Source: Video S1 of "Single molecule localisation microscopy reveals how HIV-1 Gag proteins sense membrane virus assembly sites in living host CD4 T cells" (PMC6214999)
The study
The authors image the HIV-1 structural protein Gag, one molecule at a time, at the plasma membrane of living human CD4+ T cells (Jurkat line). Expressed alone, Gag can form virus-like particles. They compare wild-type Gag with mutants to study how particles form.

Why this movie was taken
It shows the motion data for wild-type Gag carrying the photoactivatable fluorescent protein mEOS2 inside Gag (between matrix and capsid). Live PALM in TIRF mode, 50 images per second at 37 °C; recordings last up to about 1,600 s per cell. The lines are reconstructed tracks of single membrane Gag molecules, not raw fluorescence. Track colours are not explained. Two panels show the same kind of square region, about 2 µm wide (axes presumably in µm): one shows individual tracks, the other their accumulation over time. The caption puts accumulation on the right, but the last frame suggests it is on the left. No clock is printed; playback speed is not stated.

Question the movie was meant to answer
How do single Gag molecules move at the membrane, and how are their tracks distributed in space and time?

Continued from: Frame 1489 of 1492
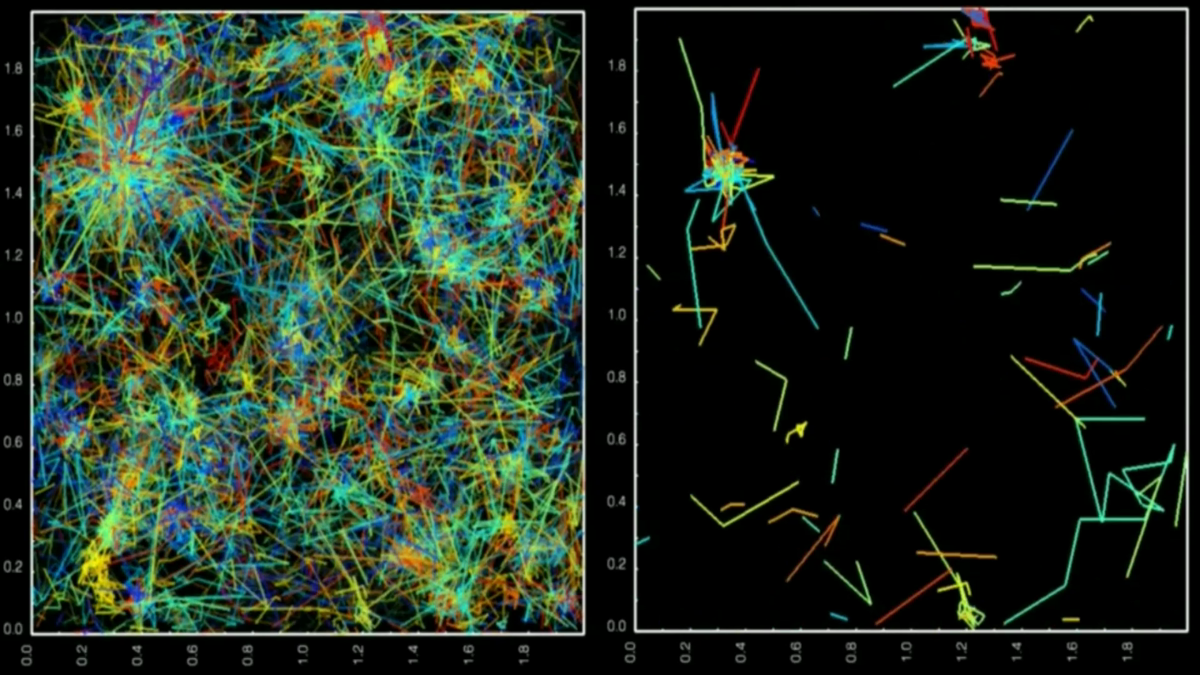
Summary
Gag is made in the cytosol and anchors to the inner plasma membrane through its matrix domain; capsid contacts and RNA can then build it into a lattice. No clock is printed, so times are frame numbers. From frame 1, Gag appears both as mobile molecules, with steps of up to 0.2-0.3 µm, and as knots about 0.1 µm wide. By frame 373, mobile tracks cover nearly the whole patch, while a broad tangle gathers at the upper left. Capture there moves about 0.3-0.4 µm overall, in jumps, then settles near frame 650. That trap recurs near one point until frame 1489, with brief lulls and one long thinning at about frames 1288-1392, then refilling. A site right of centre is revisited in short bursts (frames 64-103, 232-274, 592-622, 916-934, 1045-1066 and 1105-1123). Other traps come and go. Probably a common mobile pool feeds one or a few anchored assemblies and many unstable oligomers, but the tracks show no particle completing or leaving.

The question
The movie answers this partly. Gag moves in at least two ways: freely across the membrane, or confined to small spots, with some looser, intermediate motion. Frames 1 and 1489 show both extremes side by side. Mobile tracks are widespread, whereas confined tracks cluster and recur (frames 373, 910 and 1282). Most clusters are brief; the upper-left trap persists from about frame 650. The tracks alone do not give diffusion coefficients, fractions or dwell times. The authors' companion map of part of this area does give mobility: about 0.12-0.2 µm²/s across the membrane but below 0.01 at the upper-left trap from just before mid-movie, rising to about 0.1 late. In the second companion map, the assembled but unreleased Δp6 mutant keeps low-mobility clusters throughout. Each drawn step stays in the individual-track panel for about 18 frames, and old tracks slowly fade from the accumulated panel, on the left. Blinking and mislinking limit claims of repeated recruitment.

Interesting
1. The durable trap thins and refills at nearly the same place (frames 1282-1489), while detections elsewhere stay steady. Gag may recruit in pulses to one lattice, or one assembly may be lost and capture begin again. The late rise on the companion map favours a real change. Confidence is moderate for a local change and low for its cause, because resident molecules blink and the two movies are aligned only by position and fraction of length. Compare the gaps with those of fixed cells, blinking simulations and the Δp6 mutant, and image a second, continuous Gag label.

2. Long tracks radiate about 0.3 µm around this trap (frames 910 and 1282). Gag may exchange with nearby membrane, or the assembly may draw in mobile molecules. Confidence is low, since mislinking passers-by to a resident makes the same star. Repeat at lower activation density, test inward against outward steps, and compare an assembly-deficient mutant.

3. Capture wanders before it settles (frames 373-650), and the right-of-centre site is reused more than randomly placed sites of the same size. Some membrane may favour nucleation before a lattice becomes fixed. Confidence is moderate for the shift and the reuse, and low for the cause. Co-image PI(4,5)P2 or viral RNA, and correct drift with fiducials.

